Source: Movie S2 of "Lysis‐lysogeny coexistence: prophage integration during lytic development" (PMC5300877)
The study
The authors label single phage DNAs and the bacterial attB site, where lambda DNA can insert into the chromosome, and follow both in living infected cells to study the choice between lytic and lysogenic development.

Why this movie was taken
It is one of the example infections used to introduce the reporter system. E. coli LZ731 (dam-) was infected with fully methylated phage λWT-FP and filmed on an M9-maltose agarose pad at 30°C. Single panel, overlay of phase contrast (cells dark) and three fluorescence channels. Red: TetR-mCherry bound to about 200 tetO repeats about 1.5 kb from attB. Yellow: SeqA-YFP bound to the methylated strands of injected phage DNA; host DNA and newly made strands are unmethylated, so each injected DNA can give at most two foci. Cyan, if present: gpD-mTurquoise2, a phage capsid protein made during lytic development. Images every 5 min; printed clock 0 to 195 min. Scale bar probably 1 µm (stated for companion movies).

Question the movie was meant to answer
How do the phage DNA and attB foci move relative to each other over time, and what becomes of the infected cell?

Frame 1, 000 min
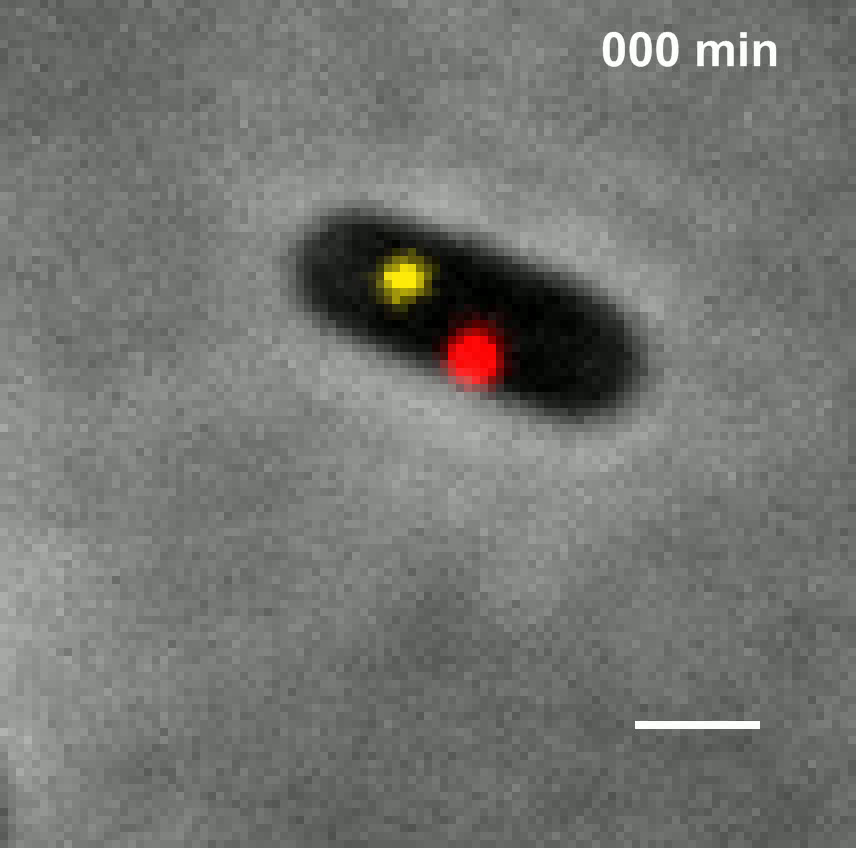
A single E. coli cell has just been infected by λ, and its fate is still open. In known λ biology, the linear genome enters through the cell envelope, circularises and is transcribed by the host. Early regulators, notably CII, then tip development either toward lysis, with DNA replication, capsid production and cell bursting, or toward lysogeny, in which CI silences lytic genes and Int, with host IHF, recombines the phage DNA into attB. Integration requires the two DNAs to meet, so the experiment asks how each one moves and whether they come together.

At this point at least one phage DNA is inside and bound by SeqA-YFP, which forms a single compact focus about a quarter of the way along the cell. The methylated strands it marks are therefore either still paired or too close to resolve; one focus cannot tell one genome from two, or rule out a first round of replication. TetR-mCherry marks one attB locus near midcell, toward the side wall, which means one copy or unseparated sisters. The two foci lie roughly 0.8 µm apart if the bar is 1 µm, so the phage DNA is not at attB. The cell is an intact, unconstricted rod about 3 µm long with no visible gpD signal, as expected before late lytic genes are expressed.

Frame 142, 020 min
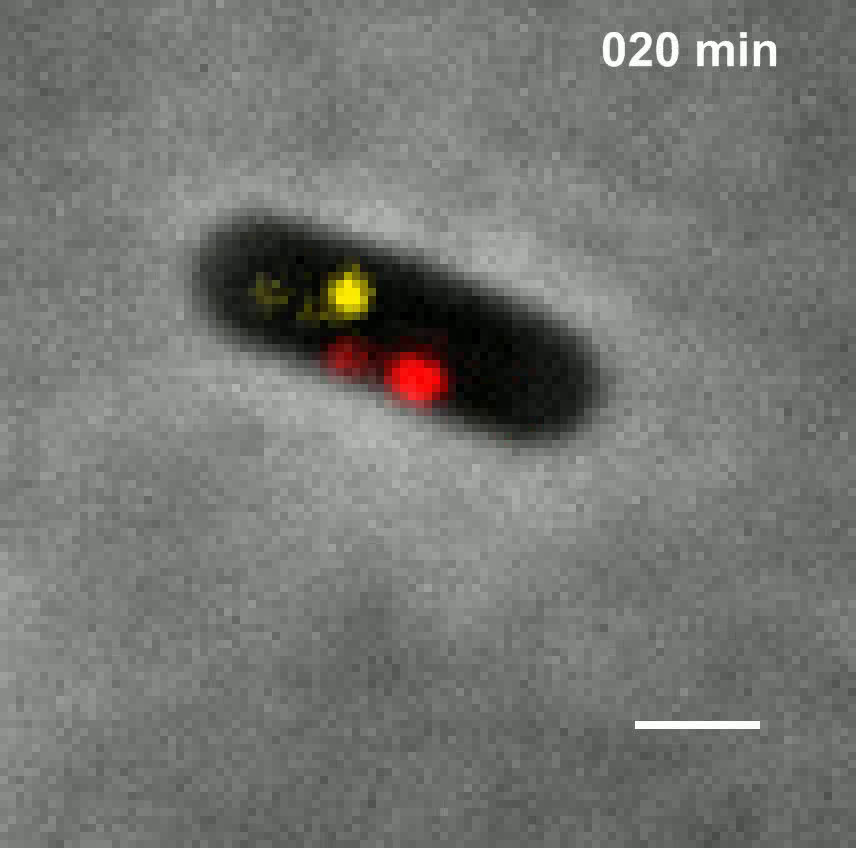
The host is still growing while the phage DNA moves around its own half of the cell and begins to come apart, without settling at attB. The cell lengthens from about 3 to 3.4 µm. The SeqA-marked DNA stretches into two touching lobes at 5 min, so it already holds more than one resolvable marked segment or strand. It drifts toward the nearer pole as its distance from attB doubles to 1.7 µm by 15 min, then its bright part moves back inward. This out-and-back path suggests confined, random motion rather than a directed search.

By 20 min TetR reports a second, weaker attB focus about 0.6 µm from the bright one, so the host has probably replicated this locus and the sisters are separating. The weak focus may be out of focus or carry less TetR. The phage DNA lies about 0.5 µm from it, close but not coincident.

Two faint SeqA patches now lie poleward of the bright focus. If both are real, three marked strands are present, more than the two a single injected genome can supply, so two phages may have infected this cell; the patches are too weak to be sure. No gpD signal is visible, so fate remains open.

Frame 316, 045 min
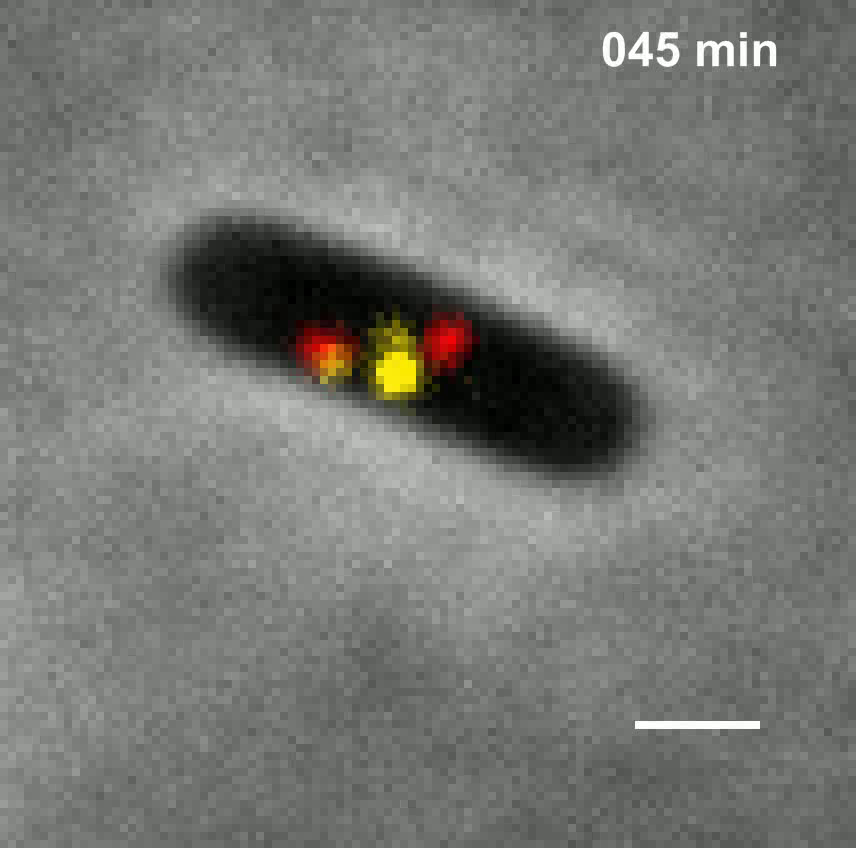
The phage DNA has replicated, and its copies now make brief visits to attB. At 25–30 min SeqA clearly resolves into two main foci, the larger elongated, as expected when replication separates methylated parental strands. At 35 and 40 min three spots are visible. Because one injected DNA can give only two, this cell probably received at least two genomes, unless a spot is a fragmented or blurred focus. The total SeqA signal also roughly doubles between 20 and 45 min, which could reflect a second genome arriving, more SeqA binding as strands separate, or marked DNA coming into focus.

The host has duplicated attB too: its sister loci are about 1.2 µm apart at 30 min and stay about 1 µm apart to 45 min, while the cell lengthens to about 4 µm without constricting. One SeqA focus comes within 0.3 µm of attB at 25 min. Another overlaps one attB at 35 min, stays beside it at 40 min and is about 0.5 µm away by 45 min, when a weaker one overlaps the other sister. Such short contacts fit chance encounters in crowded midcell; overlap at this resolution does not show integration. With no visible gpD, fate remains open.

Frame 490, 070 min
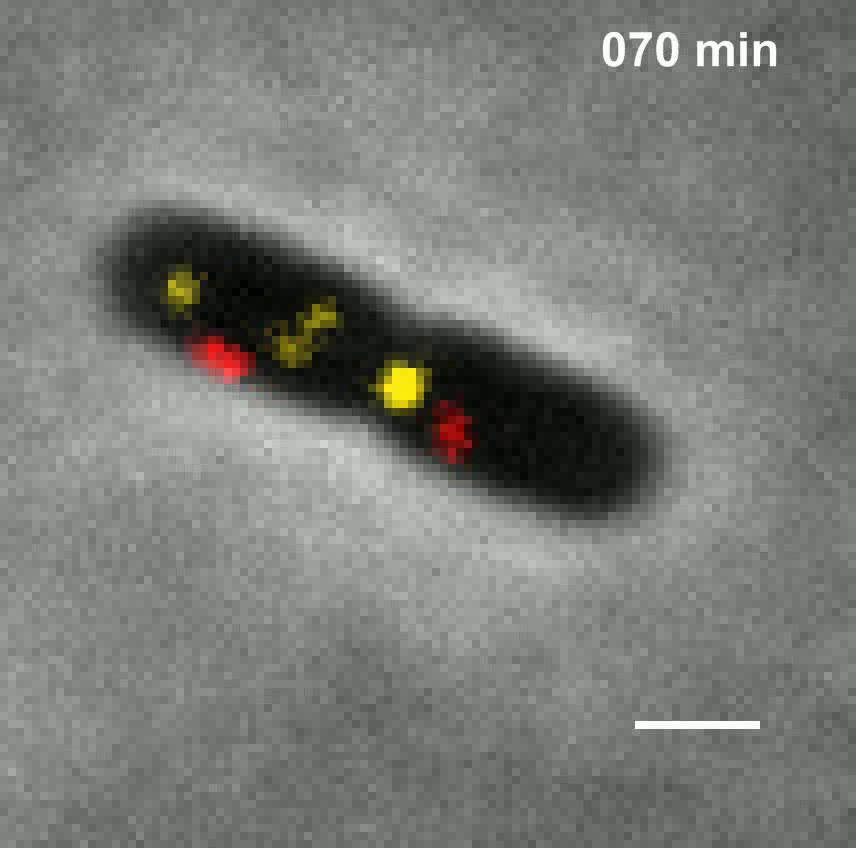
The host is now preparing to divide, which makes a lytic outcome less likely but does not exclude it. The cell lengthens from about 4.1 to 4.8 µm, and a shallow midcell constriction appears at 65 min and is clear by 70 min. Chromosome segregation keeps pace: after holding at 1 µm, the sister attB loci move to nearly 2 µm apart, one in each future daughter.

The phage DNA does not follow them. Its brightest SeqA focus stays near midcell and now lies at the constriction, about 0.5 µm from the nearer attB, while weaker copies shift from frame to frame. One overlaps an attB at 60 min, but at 70 min none does. Four SeqA foci at 55 min strengthen the case for at least two injected genomes; the brightest may hold several strands.

No gpD is visible. Division could accompany lysogeny, but a failed or delayed infection is also possible. SeqA cannot report unmethylated phage copies, so integration could go unseen.

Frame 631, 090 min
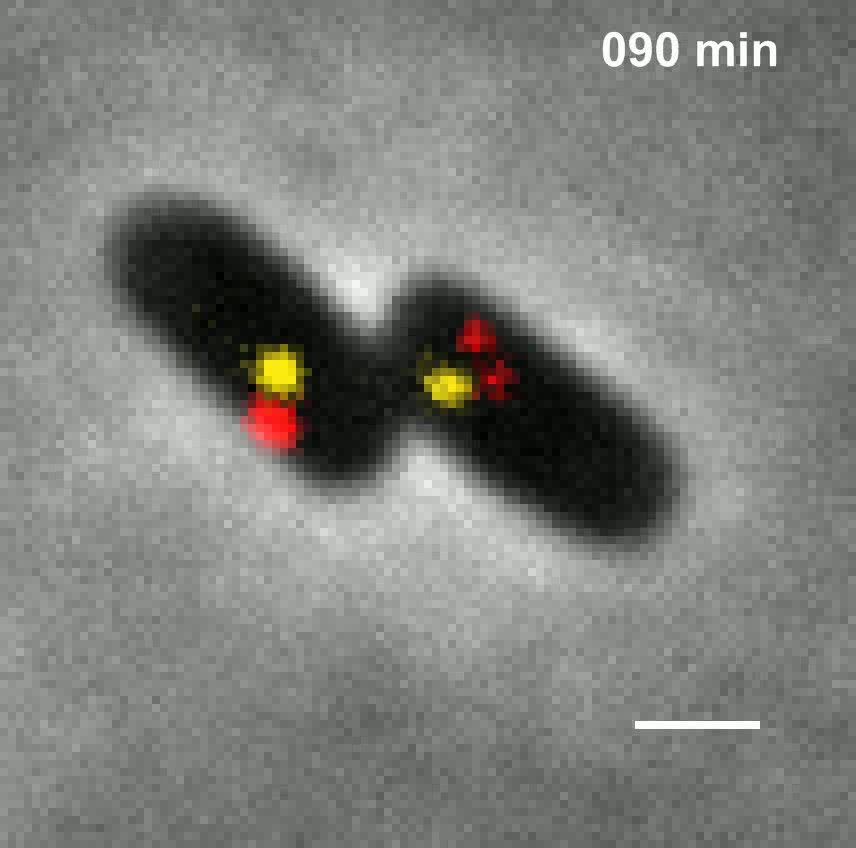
The infected cell completes, or nearly completes, division, and both daughters inherit phage DNA along with attB. The constriction deepens steadily until, by 90 min, the daughters pivot against each other at a narrow junction, as expected when septation is almost finished. Growth and division with no visible gpD make lysis less likely, though CI activity is not reported here.

The bright SeqA-marked DNA at the division site ends up in one daughter, apparently according to which side of the septum it lay on. In the other daughter, one SeqA focus overlaps attB at 75 min, separates, and then lies beside it. By 90 min each daughter holds one main SeqA focus about 0.4–0.5 µm from attB; the weaker foci have merged, faded or left focus.

This sustained proximity in both daughters is more suggestive than earlier brief contacts, but not proof of integration, because small cells also limit separation. TetR splits into two weak foci in one daughter, perhaps newly replicated attB.

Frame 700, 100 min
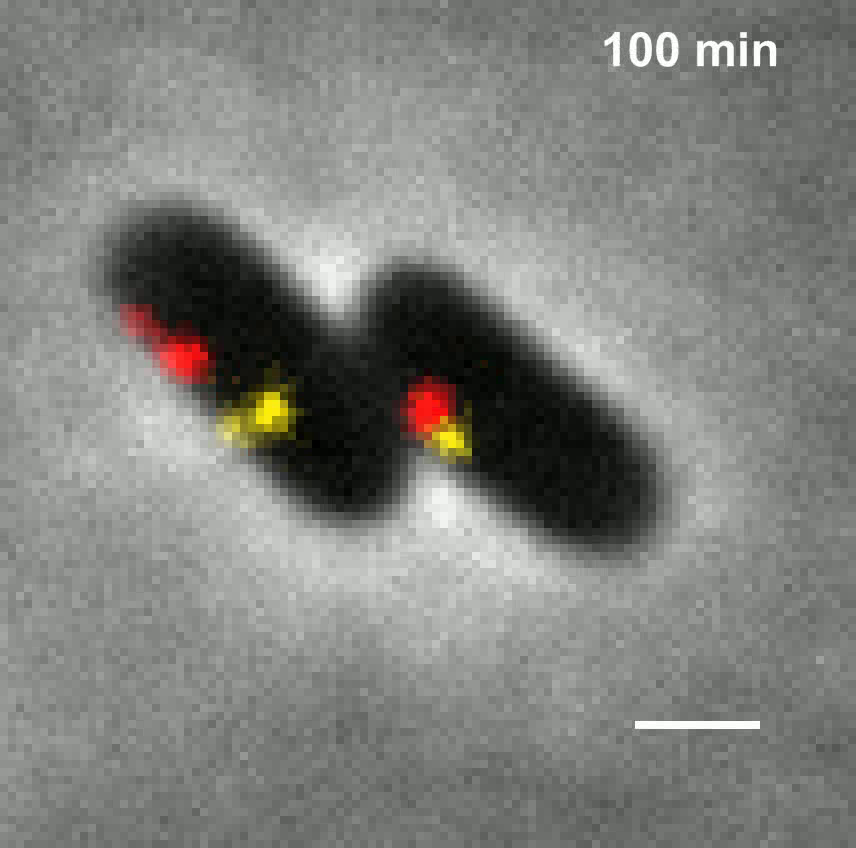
The two daughters now diverge in how their phage DNA sits relative to attB. In one daughter, the TetR-marked locus stretches at 95 min and resolves by 100 min into a strong and a weak focus about 0.5 µm apart, as expected if attB has replicated and the sisters are separating. Both lie toward the old pole, and the main SeqA focus is left about 0.8 µm from the nearer one. A weaker SeqA spot appears beside it, probably a second parental strand coming into view. My suggestion that this closeness favoured integration therefore weakens here, at least for the marked strands.

In the other daughter, phage DNA stays about 0.3 µm from attB at both times, partly overlapping it, yet switches to its other side. Association or confined motion could explain this. TetR's two weak foci there become one bright focus, so that split may have been defocus rather than lasting sister separation.

The daughters slide further alongside each other, with no visible gpD, so lysis remains unsupported.

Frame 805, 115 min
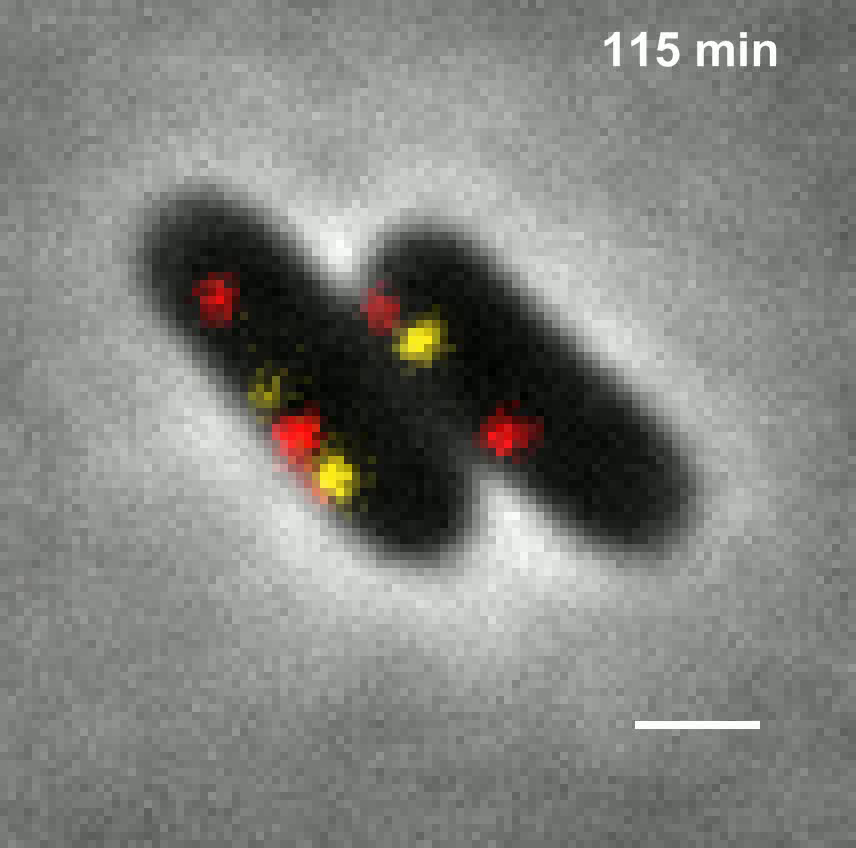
Both daughters are now replicating and segregating their chromosomes, and in one of them phage DNA appears to travel with a moving attB. In that daughter, which had one attB focus at 100 min, TetR resolves into sisters that spread to about 1.4 µm apart by 115 min. SeqA-marked DNA shifts with the weaker sister toward the new pole, overlapping it at 105 min and then lying 0.4–0.5 µm away. Shared movement supports association, perhaps integration, but the changing gap could equally reflect two DNAs in the same crowded end. My attribution of its earlier TetR split to defocus now looks doubtful.

In the other daughter, the main attB foci reach about 1.3 µm apart, with a third faint TetR signal, possibly from further replication. Its two SeqA foci separate, close up, then end on either side of one attB, the brighter overlapping weak TetR signal, so contact remains changeable.

Both daughters lengthen without visible gpD, so lysis stays unlikely, though lysogeny is unproven.

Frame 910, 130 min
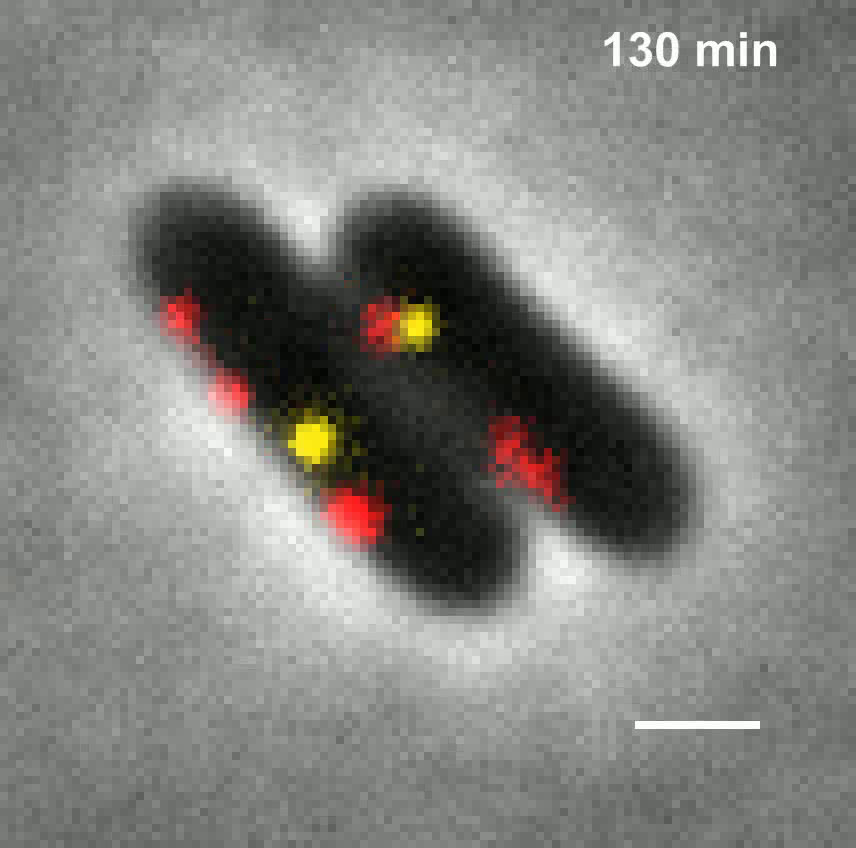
The two daughters keep growing toward another division, and their phage DNAs behave differently near attB. In the daughter with two SeqA foci, these become one bright focus by 120 min, so the strands have probably come close together, unless one left focus. That focus lies about 0.4 µm from the attB nearer the new pole at 120 min, overlaps a middle attB at 125 min, and by 130 min sits about 0.7 µm from the loci on either side. TetR shows three attB foci by 125 min, spread over about 2 µm by 130 min, supporting my suggestion of further replication. Because the middle focus may be a sister of either neighbour, the phage DNA could have changed partner or met a newly separated copy of the same one. Either way, the changing gap fits transient encounters better than a stable link to attB.

In the sister cell, the marked DNA stays with the same attB but not at a fixed distance: the gap grows from 0.4 to about 0.55 µm, then closes to partial overlap. This could reflect association or shared confinement. Its other attB stretches at 130 min, perhaps replicating.

With both cells elongating and no visible gpD, lysis remains unsupported.

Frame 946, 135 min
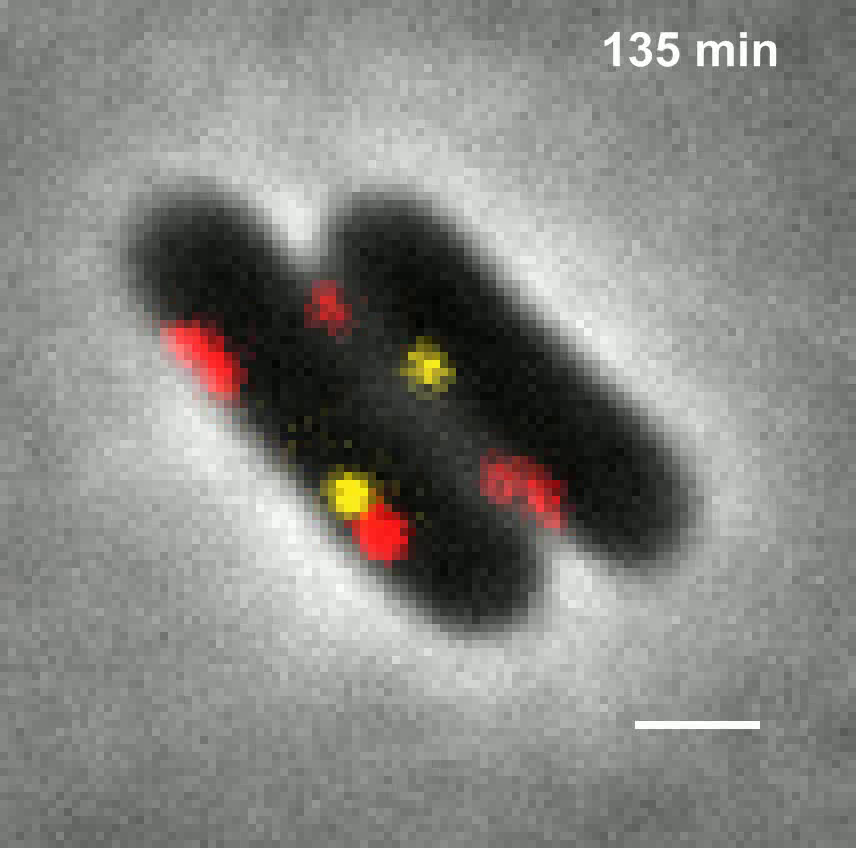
The pairing of phage DNA and attB reverses between the two daughters, which argues against either marked phage DNA being firmly fixed to the locus at this point. In the cell whose SeqA focus had kept to one attB since about 105 min, the gap opens from 0.3 to about 0.9 µm as the TetR-marked locus shifts toward the neighbouring cell and the phage DNA moves toward midcell. That weakens my case for association there, at least for these strands; an unmarked copy could still be integrated. Its SeqA focus also dims, probably from defocus. In the other cell, the phage DNA closes from 0.7 to about 0.4 µm and now touches the strongest attB, the one nearest the new pole. It lay beside the attB at that end at 120 min too, so this looks more like a return than a move to a new partner, and it fits confined wandering around one region of the cell.

That cell's two nearby attB foci now form one elongated TetR signal, so these probable sisters remain mobile and close. Both cells lengthen slightly, with no visible gpD or constriction, so growth continues without sign of lysis.

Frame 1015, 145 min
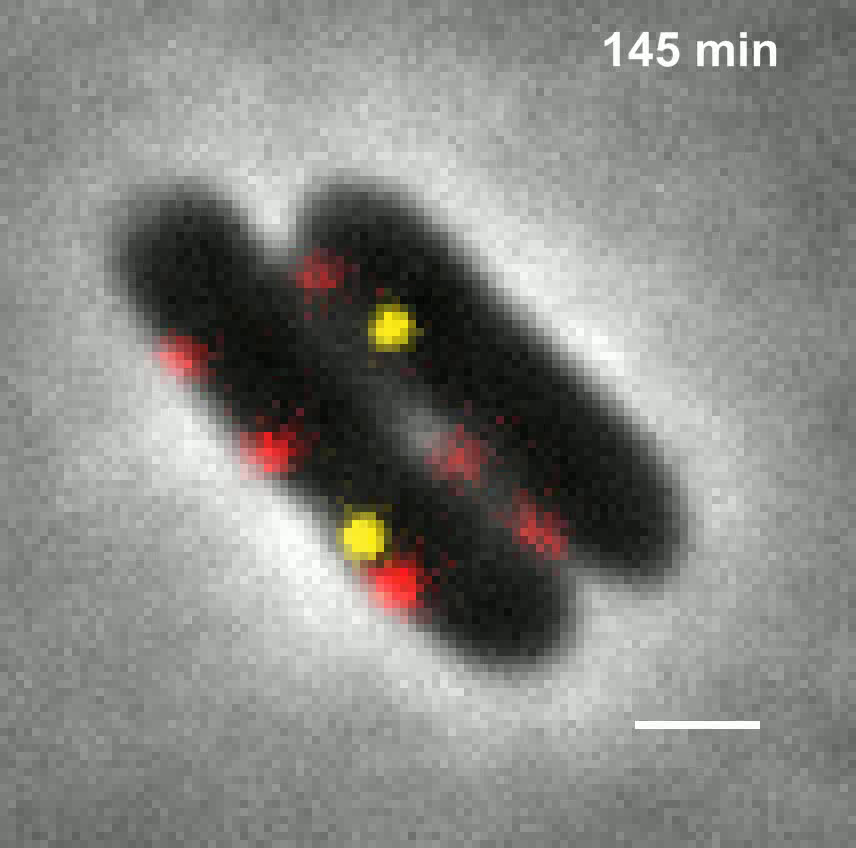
Both daughters are separating newly replicated attB sisters, so each now shows three resolved TetR foci. In the cell with the brighter phage DNA, the elongated TetR signal opens to about 0.5 µm by 140 min and 1 µm by 145 min. In its neighbour, the locus I thought was replicating splits to about 0.5, then 0.8–0.9 µm. Three foci suggest that one older attB copy has not yet replicated or its sisters remain unresolved.

The phage DNA does not divide with these loci. In the first cell, its SeqA focus stays 0.4–0.45 µm from one unsplit attB while its bearing shifts. tetO lies only 1.5 kb from attB, but SeqA can bind along the whole 48.5-kb phage genome and both DNAs jiggle, so an integrated copy need not overlap TetR exactly. This gap falls within the 0.5 µm the authors use as co-localisation, so it is compatible with integration without proving it. In the neighbour, SeqA brightens, supporting earlier defocus, and returns from 0.9 to about 0.7 µm, which is harder to reconcile with an integrated marked strand.

Both cells lengthen with no clear gpD signal. A lighter gap between their midcells may be early constriction, or just the cells parting.

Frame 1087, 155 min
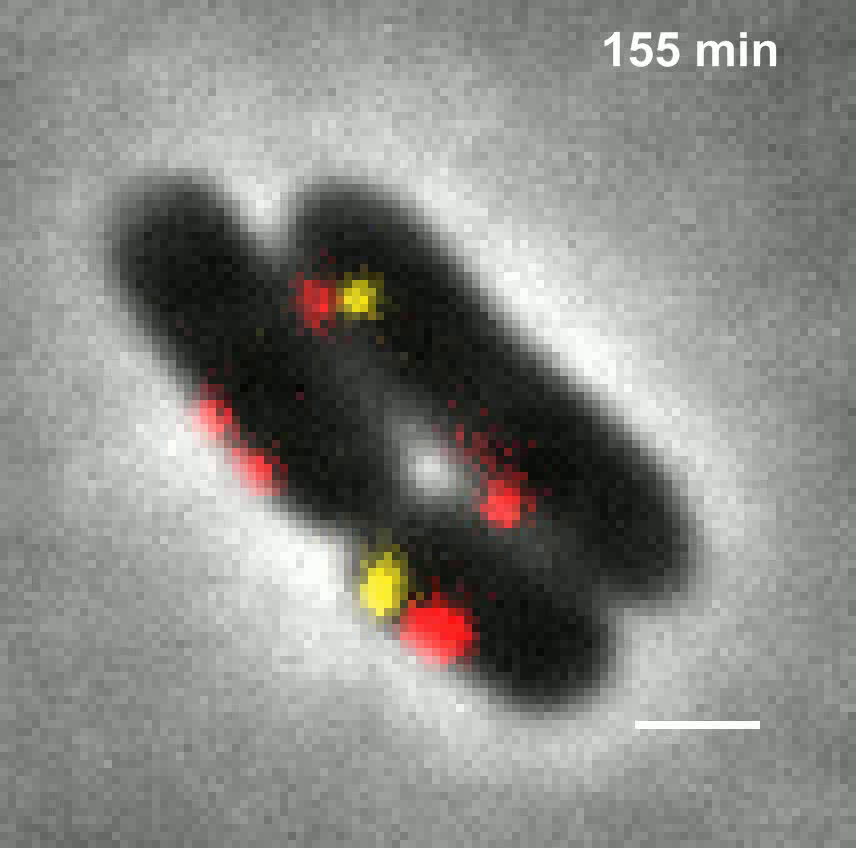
Both daughters appear to be preparing for another division, and each phage DNA is positioned to enter the same half of its cell as one attB locus. In the cell with the brighter phage DNA, a notch at midcell deepens by 155 min, supporting early constriction; the widening gap beside it suggests the neighbour may be constricting too.

In the notched cell, TetR marks a close pair on one side of the constriction and a single broadened locus on the other, perhaps replicating. The pair draws together from about 1 to 0.55 µm, and the neighbour's pair also closes up, one focus fading. Newly replicated loci therefore remain mobile, so my description of steady separation was premature.

SeqA-marked DNA stays near the single attB in the notched cell, but the gap grows from 0.45 to 0.6 µm. In the neighbour, it shrinks from 0.7 through 0.5 to about 0.3 µm. These opposite changes still favour confined motion over fixed attachment. With growth continuing and no clear gpD, lysis remains unsupported.

